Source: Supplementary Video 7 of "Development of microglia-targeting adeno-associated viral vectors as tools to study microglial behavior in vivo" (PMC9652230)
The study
The authors build AAV vectors intended to express genes in mouse microglia, using a 1.7-kb Iba1 promoter region plus target sites for two microRNAs (miR-9 and miR-129-2-3p), and test their use for imaging living microglia.

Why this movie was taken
It is a test of the vector carrying the calcium indicator G-CaMP7.09 (brighter when intracellular calcium rises). The vector was injected into the mouse cerebellum at least one week earlier. The movie is live spinning-disk confocal imaging of the granule cell layer in an acute sagittal cerebellar slice at room temperature, in a single panel. Colours are pseudo-colour for fluorescence: cold (blue) is low, hot (towards red) is high. ATP (100 µM) is bath-applied for about 30 s, at a time marked in the video. Images were taken every 2 s; playback is 60 times real time. Scale not given; how repeated frames in this file map to real time is unsure.

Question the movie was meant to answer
What do the G-CaMP signal and the shape and position of the labelled structures do over time, before, during and after ATP?

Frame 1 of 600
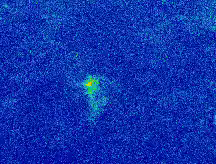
A single cell, probably a microglial cell, sits at rest in the cerebellar granule cell layer, with low but detectable G-CaMP7.09 fluorescence. The signal is strongest in a compact region that is probably the soma and fades into a tapering extension, likely a thick process; finer branches, if present, are lost in the noise. The Iba1 promoter favours microglial expression, while the miR-9 and miR-129-2-3p sites should silence transcripts that leak into other cells, so the densely packed granule neurons around it would be expected to stay dark, as the surroundings largely are here. Identity still rests on vector design and shape, not on a second marker.

In other work, parenchymal microglia keep cytosolic calcium low and survey tissue with motile processes. Extracellular ATP, a signal of damage or strong activity, opens P2X channels and activates Gq-coupled P2Y receptors that release calcium from stores through IP3, while P2Y12 guides process movement. Brief bath ATP will test whether this cell raises calcium and changes shape.

The brighter soma may reflect its greater thickness and indicator content rather than higher calcium, so one frame cannot establish activity; later changes against this baseline will be more informative.

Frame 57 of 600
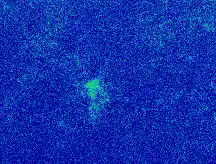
The cell shows local activity before ATP: G-CaMP7.09 rises slowly and falls again at the soma, with no cell-wide surge. The signal at one flank of the soma is high over frames 3-12, falls by about frame 20, climbs again over frames 30-40 and then drops to about half its peak level by frames 45-57. Each rise stays up for about 20 s at 2 s per frame and is many times larger than the frame-to-frame noise, so shot noise cannot explain it. Spontaneous local calcium rises are likely, though cytoplasm shifting within the soma or a slow focus change could contribute. The lower level at frame 57 is the baseline that ATP will meet.

The soma holds its place and the thick process persists, though its outline shifts between straight and bowed. A short projection beside the soma shows clearly only at frame 10, and a faint strand leads away from the soma on the side opposite the thick process. Such shifts would fit the slow surveying of resting microglia, but at this signal level real process movement cannot be separated from thin branches slipping in and out of detection.

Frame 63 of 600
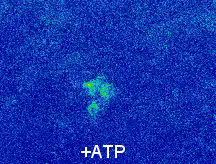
The cell reshapes before ATP is marked, and G-CaMP7.09 shows no cell-wide calcium surge in the first two labelled frames. From frame 58 to 61 a dim flank of the soma fills into a distinct lobe, while the direct link to the thick process thins and the end of that process condenses into a compact spot. When the ATP label appears at frame 62, this three-part form is already there; frame 63 mainly sharpens it.

Because the change builds steadily over several frames, it is probably more than noise, which strengthens the earlier suggestion of spontaneous surveying movement. Actin-driven flow of cytoplasm into one protrusion and out of another could produce it, as could a slow tilt or focus shift through a branched cell.

The small hot spot on the opposite flank recurs, but it had brightened before the label too, so it cannot be credited to ATP. Perfusion may not yet have brought enough ATP to the receptors.

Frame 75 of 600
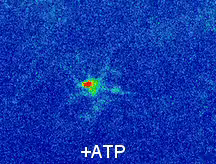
The microglial cell now begins a calcium response, probably to ATP reaching its receptors. G-CaMP7.09 at the soma's hot spot rises only modestly through frame 73, then jumps across the soma by frame 75, well beyond the earlier local rises. The lag after the label, about 26 s, fits slow perfusion into the slice. P2Y-triggered store release and P2X entry could both contribute; this signal cannot separate them.

The rise is strongest in the soma, while the lobe and thick process stay dim. Faint strands now radiate in several directions. They are probably existing branches lifted above noise by higher calcium, since some were hinted at by frames 65-67 and a whole arbor is unlikely to grow this fast.

The cell had also been sending its lobe outward before the jump. The lobe leaves the soma flank, travels about two-thirds of a soma width between frames 63 and 69, then pauses and shrinks, and by frame 75 it sits on a thin strand reaching farther out. It is therefore a swelling on an extending side process, or cytoplasm moving along an existing one. Because this movement began before the label and before the calcium rise, neither can have started it.

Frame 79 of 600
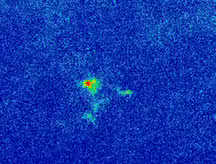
The microglial cell's calcium transient peaks and is already being reversed while the ATP label is still on. G-CaMP7.09 fills most of the soma at frame 76, then shrinks back toward the original hot spot by frame 79, just as the label disappears. Falling before washout suggests that receptor desensitization, store depletion or calcium pumping ends the response, perhaps helped by ATP-degrading ectoenzymes; none of these is measured here.

The side process responds differently from the soma: its outer segment brightens most at frames 77-78, just after the somatic peak. At the same time its brightest point moves from the old swelling to a site about two-thirds of a soma width farther out, which the thin strand had reached by frame 75. The process has probably extended, with its tip lit by calcium; a calcium signal spreading outward or cytoplasm shifting along an existing process could also contribute. The other radiating branches peak at about frames 76-77 and largely fade with the soma, supporting the idea that calcium revealed them rather than new growth.

The thick process instead keeps a compact end that brightens slightly by frame 79, so late calcium there or local thickening is possible.

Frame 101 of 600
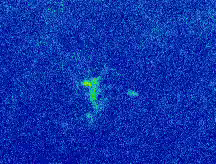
After ATP, the microglial cell settles out of its calcium transient and keeps extending its side process. G-CaMP7.09 in the soma drops quickly by frame 83 and then stays close to its pre-ATP level. The hot spot brightens briefly at frames 94-97, but no more than in its earlier rises, so it is not clearly a second response.

The side process's swelling separates visually from the soma as its inner strand fades, brightens again at frames 87-90 and moves farther out, more slowly than before, then dims by frame 101. It now lies about one and a half soma widths beyond where the lobe first stood. It is probably still connected by a branch too thin to detect.

The base of the thick process fills progressively from frame 86, forming a continuous column from soma toward its end by frame 97, while that end fades. Because this builds while somatic calcium is low, cytoplasm probably flows into the base, restoring the link that thinned before ATP; local calcium or a focus shift could contribute.

The outward movement began before ATP, so ATP cannot be named as its trigger, though it may have sustained it.

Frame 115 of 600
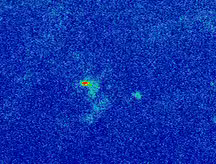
The microglial cell keeps remodelling its thick process with no second cell-wide calcium rise. The filling of the process base that followed ATP proves temporary: the column stays prominent to about frame 110, then thins and dims by frames 113-115. Meanwhile a faint offshoot becomes clearer on one flank of its outer part from frame 103 and remains at frame 115, so cytoplasm may be shifting from the main shaft into a side branch, probably by local actin remodelling. A branch drifting into focus could look similar.

At frame 115 G-CaMP7.09 rises sharply in the small hot spot at the soma's edge while the adjacent soma and process stay dim. This could be a confined calcium event or indicator concentrating in a compacting region; only a longer rise would set it apart from the recurrent flicker.

The side process's swelling survives the dimming noted earlier, rounding up and lying slightly farther out, which fits continued slow movement of a process still probably attached by an undetected strand.

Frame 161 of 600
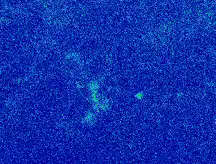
The microglial cell loses its resting soma signal, completes the outward run of its side process and then fires a brief calcium rise there alone. The hot spot's flash at frame 115 is gone one frame later; a weaker spot persists to about frame 126 and fades to a dim stub by frame 130, leaving soma G-CaMP7.09 at about half its level just before ATP. Because this is a steady decline, it is probably cytoplasm or indicator leaving that edge, falling resting calcium or focus change, rather than a prolonged calcium event.

The side process's swelling stops by about frame 120, some two soma widths beyond its start, and stays there. It then brightens abruptly at frame 146 and is back near its earlier level by frame 153, while the soma stays steady. A faint strand toward the soma appears with that peak, supporting the suspected attachment. Thin processes can isolate calcium signals because they hold little cytoplasm and exchange it slowly. Local store release or channel entry could be the source, and lingering ATP effects cannot be separated from spontaneous activity.

The thick process's offshoot is a broad lobe by frames 146-153, probably through cytoplasmic inflow, and on the opposite side a faint branch end becomes clearer and curves by frame 161.

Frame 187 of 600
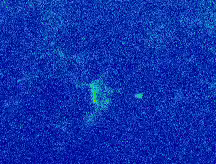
The microglial cell broadens its central body while its distal compartments change separately. The gap between the soma-side column and the broad lobe fills by frame 178 and stays filled through frame 187, probably as cytoplasm or an actin-supported membrane sheet spreads between them. G-CaMP7.09 also rises modestly along the column. This could be slow calcium elevation, but the widening suggests that added cell thickness contributes, unlike the abrupt ATP transient.

The compact end of the thick process stays prominent to frame 178, then dims and becomes diffuse by frame 183. Because the body brightens as this end fades, bleaching or a uniform signal change is unlikely; cytoplasm may be drawn inward, though a tilt through focus could mimic it.

A slender projection from the soma's other pole becomes clear at frame 174 and is nearly gone by frame 187. It leaves the soma where a branch lit up during ATP, so it is more likely that surviving branch refilling or passing through focus than a new protrusion. The side process's swelling holds its place, so remodelling is local rather than whole-cell movement.

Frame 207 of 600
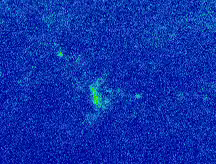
The microglial cell raises G-CaMP7.09 signal in one distal branch and again along its central column, while its other parts stay level or fade. On the long, faint branch leading away from the soma opposite the thick process, a diffuse streak present to frame 197 gives way to a compact spot by frame 200, brightest at frame 207. This is probably a small swelling with a local calcium rise, though cytoplasm condensing there, or the branch moving into focus, could look the same. Broken signal between spot and soma suggests they are connected.

The column dips around frames 194-197 and recovers by frames 204-207, while the adjoining lobe looks fainter at the end. A renewed calcium rise or cytoplasm returning to the shaft could explain this. The side swelling, steady since its calcium event, begins a gradual fade after frame 197 and has lost about a quarter of its signal by frame 207.

The thick process's end becomes compact again at frames 190-194 before turning diffuse, so its earlier fading was probably not lasting withdrawal but reversible reshaping or focus change.

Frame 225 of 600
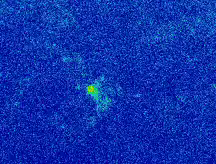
The microglial cell concentrates its G-CaMP7.09 signal at one edge of the soma while its distal compartments fade. Signal spread along the column at frame 207 gathers toward the soma end by frame 213. From frame 219 it intensifies into a compact, rounded spot, the strongest soma signal since the original hot spot faded before frame 130. This gradual build-up, lasting several frames, is probably a local calcium rise, perhaps from store release, at a site slightly nearer the thick process than the first hot spot. Cytoplasm drawing in from the column would also concentrate indicator there, and both may occur together.

The swelling on the opposite branch fades by frame 213, and from frame 216 a weaker, elongated patch lies slightly closer to the soma. The branch's calcium event has probably ended while its cytoplasm slid inward, although a focus change could mimic this. The side swelling keeps fading without recovery and is nearly undetectable by frame 225, having barely moved. Falling calcium, thinning or loss of focus could explain that. The broad lobe persists, so the cell is not fading uniformly.

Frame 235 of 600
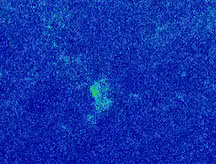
The microglial cell ends its local soma-edge signal and spreads back into a broader, more evenly filled body. G-CaMP7.09 in the hot spot stays high through frame 228, weakens by frame 230 and is only modestly raised from frame 232. What remains lies slightly farther into the body. As it falls, the flank beside it fills, joining the soma and broad lobe into one mass by frames 233-235. Calcium was probably pumped out or back into stores while cytoplasm moved out of the compacted edge. Because dimming and widening coincide, this supports the earlier idea that compaction contributed to the bright spot, though a focus shift could imitate it.

The end of the thick process becomes distinct again at frames 233-235, another reversible change. The side process is not lost: a thin strand shows at frame 233 and a weak patch remains at frame 235, so its swelling had probably thinned or dimmed. The opposite branch only flickers, with no clear new event.

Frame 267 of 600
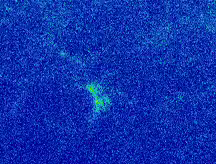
The microglial cell narrows its body again and moves its strongest G-CaMP7.09 signal from lobe to soma and back. The flank that had filled thins from frame 246, leaving a waist between soma and lobe, so the merged mass was temporary. At that moment the lobe's inner side brightens, peaking near frame 247 and fading by frame 255. The soma edge then brightens modestly at frame 256, its signal stretches down the column by frame 262, and by frame 267 the focus at the column-lobe junction has returned. A slow local calcium rise that recurs, or indicator-rich cytoplasm passing back and forth along the column, could explain this order; the narrowing favours some contribution from cytoplasmic redistribution. It remains local, unlike the ATP transient.

The side process shows a weak patch over about frames 240-248, roughly half a soma width closer to the soma than its swelling had been, so it has probably begun to withdraw. The opposite branch regains a compact swelling from frame 240 that persists through frame 262 and shows a faint strand toward the soma at frame 267, supporting their connection. The thick process's end becomes faint and diffuse after frame 240, probably by thinning or loss of focus.

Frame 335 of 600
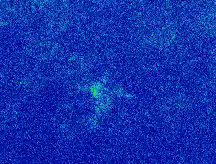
The microglial cell passes its strongest G-CaMP7.09 signal between soma, column and lobe, then sends material out into its side process again. The two foci dim as the soma flank and a short projection beside it fill by frame 278. One focus reappears in the lobe near the thick process at frame 301, the signal forms a continuous column at frame 312, and the column stays bright from frame 316 to 324. A local calcium rise is likely at that peak, but the narrowing column may also concentrate indicator.

As the column brightens, the flank swells outward from frame 316 and becomes a thick arm by frames 320-324. Its front advances about two-thirds of a soma width by frame 331, and by frame 335 the arm is thinner and fainter, its base nearly separated from the dimming body. This repeats the order seen around ATP, flank filling first and a detached swelling later, but now without ATP. Cytoplasm probably refilled the surviving side process, although a new protrusion or focus shift is possible.

The opposite branch's patch lies closer to the soma from frame 278, fades by frame 324 and returns only as a weak spot. The soma stays put, so remodelling remains local, long after ATP.

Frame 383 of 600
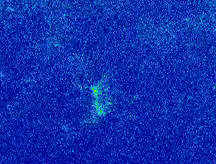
The microglial cell carries its side-process swelling farther out, then withdraws it while the soma-column body refills. The arm's outer part condenses into a compact, elongated swelling by frame 348 and holds about two-thirds of a soma width beyond its frame-331 position through frame 351, not quite as far as the swelling reached after ATP. By frames 356-361 its brightest part lies closer to the soma and a thin strand joins it to the body; by frame 375 it is nearly gone. This fits extension and withdrawal of a surviving process.

The mid-column brightens clearly at frames 351-355, with the signal reaching toward the lobe at frame 359. A modest local calcium rise is likely, though thicker cytoplasm would add to it. By frame 375 the body is broadly filled, and by frame 383 it has narrowed to two foci, at the soma edge and the column-lobe junction. The same pair appeared at frame 267, so these may be preferred sites of calcium release or of cytoplasmic thickening.

Fine branches at the soma pole opposite the thick process also show through frame 367, then fade. The thick process's end becomes compact at frames 367-375 and diffuse again by frame 383. This sequential exchange fits ongoing surveying, although focus drift could contribute.

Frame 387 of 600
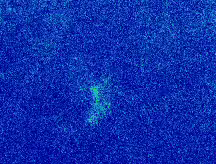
The microglial cell gives up its two foci and extends its signal from the column-lobe junction into the thick process. G-CaMP7.09 at the soma-edge and junction foci drops by frame 384, while the process end, diffuse at frame 383, gathers into a compact patch by frame 385 and stays joined to the body through frame 387. Because the junction dims as the neighbouring end fills, cytoplasm probably moves outward into the process, reversing the inward gathering seen just before. A slight focus change could produce the same exchange.

A calcium event is not needed to explain this: the end's bright point at frame 386 is gone one frame later, and the soma never rises with it. The quick loss of both foci also weakens the idea that the pair at frame 383 marked sustained calcium release. The soma and upper column hold their place, so the remodelling remains confined to the process and its base.

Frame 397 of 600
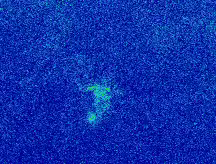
The microglial cell broadens its soma and column while the end of its thick process condenses, with no sudden cell-wide calcium rise. The narrow column of frame 387 loses its sharp axis as the flank beside the soma fills from frame 390, and by frame 397 soma and column form one wide, fairly even body. Because G-CaMP7.09 spreads as the body widens, cytoplasm probably moves into the flank, though a modest calcium rise or focus shift could add to it.

At the soma's other edge, a short projection brightens from frame 394 and stays bright through frame 397. This is steadier than the usual flicker, so local calcium or inflowing cytoplasm is likely.

The process end rounds into a compact spot from frame 389, and its link to the body thins by frame 392 but remains detectable. The outward filling noted at frame 387 therefore probably left a swelling at the end, while the body refilled separately. The faint signal beyond the filled flank at frame 397 is too weak to call a new process.

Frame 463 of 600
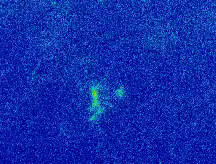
The microglial cell pushes signal out along its side process again and again, while G-CaMP7.09 rises at the soma edge. Three times the soma flank fills (near frames 400, 428 and 455) and an arm or swelling then appears farther out: a broad patch at frames 404-411, a small isolated streak at frames 438-441, and a rounded, separate swelling by frames 461-463. The rounds are about 55 s apart at 2 s per frame, and each advances by up to about one soma width. Repeated waves of cytoplasm, or actin-driven extension and withdrawal, would fit this order.

The soma-edge hot spot is strongly raised from about frame 408 to 424, fades by frame 430 as the body broadens, and returns along the column at frame 463. Local calcium release probably contributes, since the first rise is intense, confined and lasts over 30 s, but compaction of cytoplasm could add to it. At frame 441 the focus lies instead at the column-lobe junction while the soma is dim, so these sites need not be active together.

The thick process's end is compact both when the soma edge is bright (frames 411-419) and when it is dim (frame 452). A single focus swing through the whole cell therefore explains these changes poorly, although local tilt cannot be excluded.

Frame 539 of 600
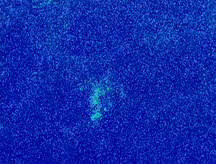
The microglial cell refills its side process twice more and shifts its strongest G-CaMP7.09 signal to the thick process. By frames 474-478 a broad, dim arm from the body joins the isolated swelling, which had kept its position to frame 472, so the strand long suspected to link them has probably refilled. The arm narrows again to a faint outer patch by frames 484-488 and is lost by frame 501, when the flank beside the soma fills instead. A further weak arm extends at frames 518-522, again leaving only an outer streak at frame 539. The flank keeps filling roughly every 45 s, long after ATP.

The thick process's end brightens at frame 488 while the soma is dim, dips at frames 496-501, and is strong again by frame 510. The column follows, brightest at about frames 518-522, with the soma-edge spot still visible at frame 526. These are probably local calcium rises at separate sites, with cytoplasmic thickening contributing, and all have weakened by frame 539.

The end peaks before the column, so signal or cytoplasm may pass from process to body, and a uniform focus swing is less likely. The final dimming could be calcium recovery, defocus or bleaching; no ATP-like surge recurs.

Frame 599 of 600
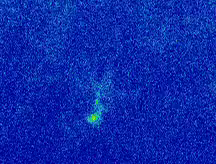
The microglial cell shifts its signal from the soma-column body into the end of the thick process, without another ATP-like surge. G-CaMP7.09 brightens in the mid-column and process end together at frames 559-566, with the column ahead. The end then takes over as a compact point at frames 570-579, eases at frame 584, and rises again to its strongest level of the whole movie by about frame 597. By frame 589 the column's focus leans toward the lobe as the soma dims, and by frame 599 the column is a thin strand leading to a broader, bright end. The gradual, stepwise build-up suggests a sustained local calcium rise, while the thinning column suggests that cytoplasm also flowed outward; a tilt through focus could contribute.

The side process shows only a faint patch at frames 579-589, lost by frame 599. The recovery of the end argues against bleaching as the main cause of the dimming at frame 539. The cell finishes active and locally remodelling but not displaced, and similar local behaviour without ATP earlier in the movie means this late activity cannot be credited to ATP.

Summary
A single labelled cell, probably a microglial cell, expresses G-CaMP7.09. In other work, ATP raises microglial calcium through P2X entry and P2Y-triggered store release. The ATP label spans frames 62-78, about 34 s at 2 s per frame, so the movie covers roughly 20 min. Before ATP the soma already shows two slow local rises (frames 3-12 and 30-40), and from frame 58 its flank fills and starts outward along a side process. About 26 s after the label appears, calcium rises across the soma (frame 75), peaks at frame 76 and is near its pre-ATP level by frame 83; the outer side process peaks slightly later (frames 77-78). The side process's swelling travels about two soma widths in about 2 min, fastest during the label, stops near frame 120, and fades and withdraws after about frame 200. Soma signal falls to about half its level just before ATP by frame 130. The cell never repeats the surge, but shows local signals in the side process (frame 146), at the soma edge (frames 219-228, 408-424), along the column (frames 316-324) and at the end of the thick process (rising to its maximum near frame 597). New outward runs of the side process start near frames 316, 400, 430 and 450. The soma does not migrate; a slow lateral drift of about a third of a soma width is shared with the surrounding tissue.

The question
The movie answers partly. The G-CaMP signal varies locally before ATP, rises briefly across the soma and branches during the label (frames 75-79), then returns to its earlier level, with scattered local rises until frame 599. The calcium response is the clearest result, though one cell without a vehicle control cannot prove ATP caused it. Shape also changes clearly: a side-process swelling moves out, holds and withdraws, and smaller outward runs repeat later. The first run starts about 8 s before the label and over 30 s before the calcium jump, so ATP did not start it, though ATP may have sped or prolonged it. Weak signal and a single focal plane prevent firm separation of tip growth, cytoplasm moving along an existing process, calcium and focus change.

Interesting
The soma's calcium falls before the ATP label ends (frames 76-79). This could mean receptor desensitization, store depletion or rapid ATP breakdown. In the study's other ATP recording, a cell's signal stays raised to the end of its first ATP label, so early decline is not a fixed feature. I am fairly sure of the timing, but not of the cause. Repeated pulses, a non-hydrolysable agonist, and P2X or P2Y blockers would separate these.

The side process moves out before the soma's calcium rises, and its tip later fires alone (frame 146). In other work, spontaneous calcium transients in slices are about five times more frequent in microglial processes than in somata (PMC10791787), extending processes carry the largest calcium signals in mice under isoflurane (PMC7402678), and resting surveillance does not need P2Y12 (PMC5783715). This movement may be ordinary surveying that ATP overlapped. I am moderately sure of the order. A calcium-insensitive red indicator in the same cell with three-dimensional imaging, and longer vehicle-treated recordings, would test it.

The soma flank fills repeatedly, roughly every 45-55 s late in the movie (about frames 376-521), and outward movement of the side process tends to follow. This may be a cycle of actin protrusion or cytoplasmic flow. The rhythm is loose and comes from one cell, so I am unsure. Actin inhibitors and faster volume imaging could decide, and would also show whether the final bright process end is calcium, thickening or focus.

